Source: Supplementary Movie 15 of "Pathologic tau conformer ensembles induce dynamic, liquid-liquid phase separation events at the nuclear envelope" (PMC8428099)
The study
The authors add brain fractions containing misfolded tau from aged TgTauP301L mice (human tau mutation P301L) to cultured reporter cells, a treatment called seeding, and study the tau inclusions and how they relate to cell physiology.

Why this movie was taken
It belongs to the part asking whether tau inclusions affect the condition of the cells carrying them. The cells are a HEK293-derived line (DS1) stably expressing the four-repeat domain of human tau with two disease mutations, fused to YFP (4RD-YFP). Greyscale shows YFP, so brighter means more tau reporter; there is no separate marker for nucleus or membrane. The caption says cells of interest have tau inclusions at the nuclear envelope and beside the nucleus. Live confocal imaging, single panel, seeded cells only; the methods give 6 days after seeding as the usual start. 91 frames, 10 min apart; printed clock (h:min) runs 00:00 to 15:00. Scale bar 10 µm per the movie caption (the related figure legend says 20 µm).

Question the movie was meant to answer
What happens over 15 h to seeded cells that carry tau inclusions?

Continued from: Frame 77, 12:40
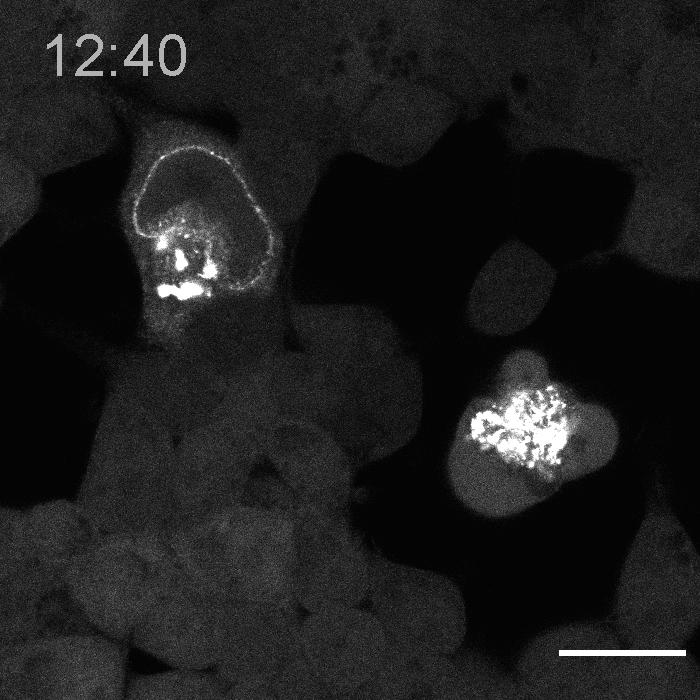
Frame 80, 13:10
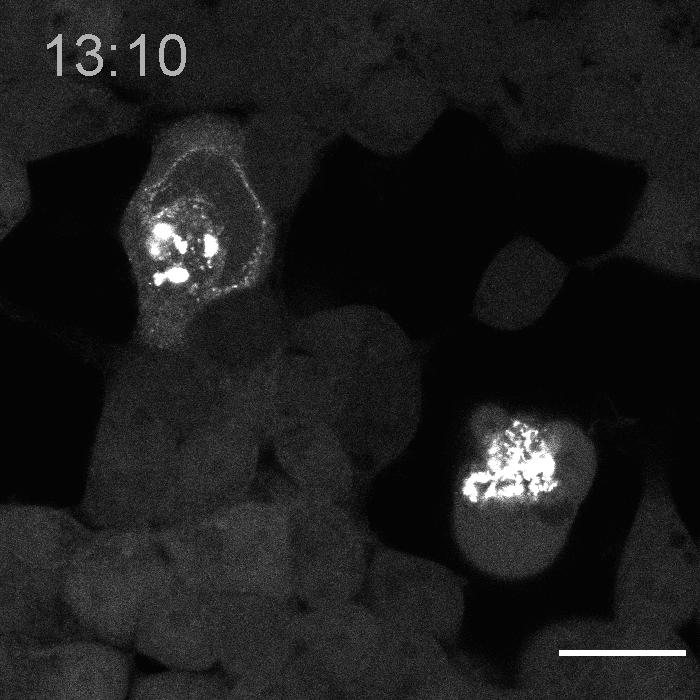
The right-hand cell is settling into late-stage swelling, with its cortex now too weak or too stretched to cycle blebs as it did earlier. The same two large, smooth blebs can be followed throughout, and the larger one elongates mainly between 13:00 and 13:10. The tau stays in a granular body with a nearly straight edge against that bleb, so these deposits probably remain cross-linked or held by a collapsed nucleus or cytoskeleton while fluid cytoplasm moves past. The blebs still hold more diffuse reporter than neighbouring cells, so the membrane has not grossly ruptured. Their reporter nevertheless dims by roughly a sixth while the cell's profile barely grows, so slow leakage is now likelier than dilution alone. The cell also drifts and turns, consistent with poor adhesion.

In the left cell, the nucleus folds further around its deposits: one limb thins, and the inner border becomes a rounded, granular arch. The bar breaks into lumps while a deposit by one lip enlarges, probably by merging. Its tau rim turns fainter and more beaded, perhaps through tilt, but the cell neither shrinks nor blebs.

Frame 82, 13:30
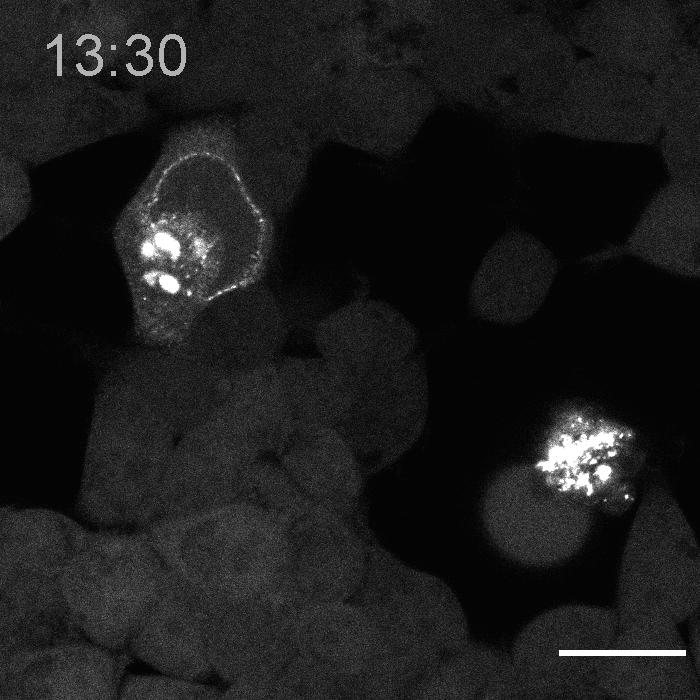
The right-hand cell is probably losing membrane integrity around its tau core, the step into secondary necrosis that the swelling anticipated. The change is abrupt. By 13:20 the side blebs have collapsed or left the plane, and the largest has become a nearly round sphere joined to the core over a narrow contact. By 13:30 the small lobes beside the core hold very little diffuse reporter, whereas the sphere has dimmed only toward the neighbours' level. Leakage from the core, with the sphere sealed or nearly sealed off, would explain this, but rolling through the plane could contribute and no permeability dye confirms it. The tau stays with the core as a coherent granular mass, a few puncta entering a side lobe, as it shifts about 5 µm (by the caption's scale bar) toward a tapered neighbour. That contact does not show uptake.

The left cell's deposits regroup into two clusters, while the nuclear-side one becomes hazy. Its tau rim sharpens again, supporting tilt rather than loss at 13:10, and it shows no sign of dying.

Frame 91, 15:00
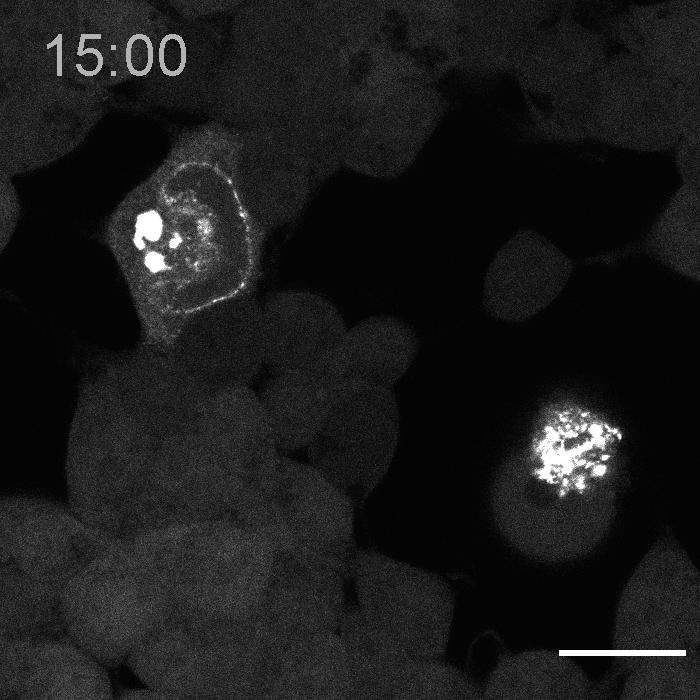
The right-hand cell has become a mostly inert remnant, the likely end of its apoptosis and secondary swelling. Its bleb cycling has stopped, so its actomyosin cortex is probably no longer working. One dim side lobe with a few puncta stays beside the core until about 14:50. The sphere widens slightly, and its diffuse reporter falls by about a quarter between 13:30 and 15:00 while cells in the sheet stay nearly constant, so bleaching is unlikely to explain it. Slow leakage through a failing membrane is probable, with dilution or a small focus shift contributing; the sphere has not emptied, so it has not burst open. Tau deposits increasingly overlap or project into the sphere, making the sealed-off compartment I proposed at 13:30 less certain. A reporter-poor pocket at the core's junction with the sphere sharpens from about 14:10 and could be a vacuole or nuclear remnant. The inclusions persist as a granular mass, outlasting the cell's organization.

The left cell's cytoplasmic deposits coalesce into two dense bodies and a smaller one by 15:00, beside a crescent-shaped nucleus. Its rim breaks up around 14:20 but is traceable again by 14:40, favouring tilt over damage. It survives 15 h with inclusions, so this pair shows that death is possible, but not that tau caused it.

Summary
In these HEK293-derived cells, misfolded tau seeds are known to template soluble 4RD-YFP into inclusions. At 00:00 two cells carry tau along the nuclear envelope and in deposits beside an indented nucleus, while neighbours hold dim, diffuse reporter. Until about 05:40 both cells remodel these deposits, which gather and separate in the nuclear hollow, perhaps around the centrosome.

The right-hand cell then fails. It shrinks and its nucleus buckles by 06:10, blebbing starts at 06:20, and its tau rim turns thick and lumpy from 07:10. A clear nuclear outline is gone by 08:10, apart from ambiguous darker patches. Blebbing continues for about five hours, with a near standstill from 09:50 to 10:20. Small reporter-filled spheres appear at neighbouring cells at 09:50–10:20 and 11:00. The cell swells from about 12:00, and by 13:30 a smooth sphere adjoins a granular tau core, which persists to 15:00 while the sphere slowly loses reporter. Apoptosis followed by secondary necrosis is the likeliest reading.

The left cell keeps a largely traceable rim and smooth cytoplasm, ending with dense cytoplasmic deposits beside a crescent-shaped nucleus.

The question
The movie answers this partly. It clearly shows that inclusion-bearing cells can meet different fates: one dies, probably by apoptosis (04:00 intact, 06:10 shrinking, 06:20–07:30 blebbing, 13:30–15:00 swollen remnant), while the other survives 15 h with similar inclusions, which keep remodelling. The inclusions were present before death and outlast the cell's organization.

It does not show that tau caused the death. Only two converted cells are followed, with no caspase reporter or permeability dye, and phototoxicity or detachment could contribute. Inclusion-free neighbours show no comparable collapse in view, nor do cells sampled in the study's movie without seed-competent tau over 12 h. But in four of its other seeded movies (Supplementary Movies 7, 11, 13 and 14), the inclusion-bearing cells sampled also stay intact for 8–13 h, so death is not the usual outcome on this timescale and higher risk is not established.

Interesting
First, both converted cells start with more diffuse reporter than their neighbours, about threefold or more in the cell that dies, although inclusions should consume it. In two of the other seeded movies (11 and 13), sampled converted cells are no brighter, and often dimmer, outside their inclusions than unconverted ones, so these two look unusual. High expression may favour conversion or death, or inclusions may slow clearance. The difference is clear, its cause is not. Imaging from before seeding, with a co-expressed reference protein and degradation assays, would separate these.

Second, the deposits repeatedly join and part within a nuclear hollow, as at 04:00, 07:30 and 10:40 in the left cell. They may be clustered by dynein near the centrosome rather than fused. I am moderately sure of the remodelling, less of the mechanism, because focus shifts contribute. Centrosome and lamin markers, volumetric imaging and dynein inhibition would test it.

Third, soluble reporter fills most blebs and the final sphere while most inclusions stay as a granular core; one bright deposit did enter a bleb at 08:50. Death may therefore leave a concentrated, potentially seed-competent remnant, and pass small vesicles to neighbours. Persistence is clear; seeding activity is speculative, and no uptake is shown. Isolated remnants could be added to fresh reporter cells, with uptake tracked by membrane dyes.

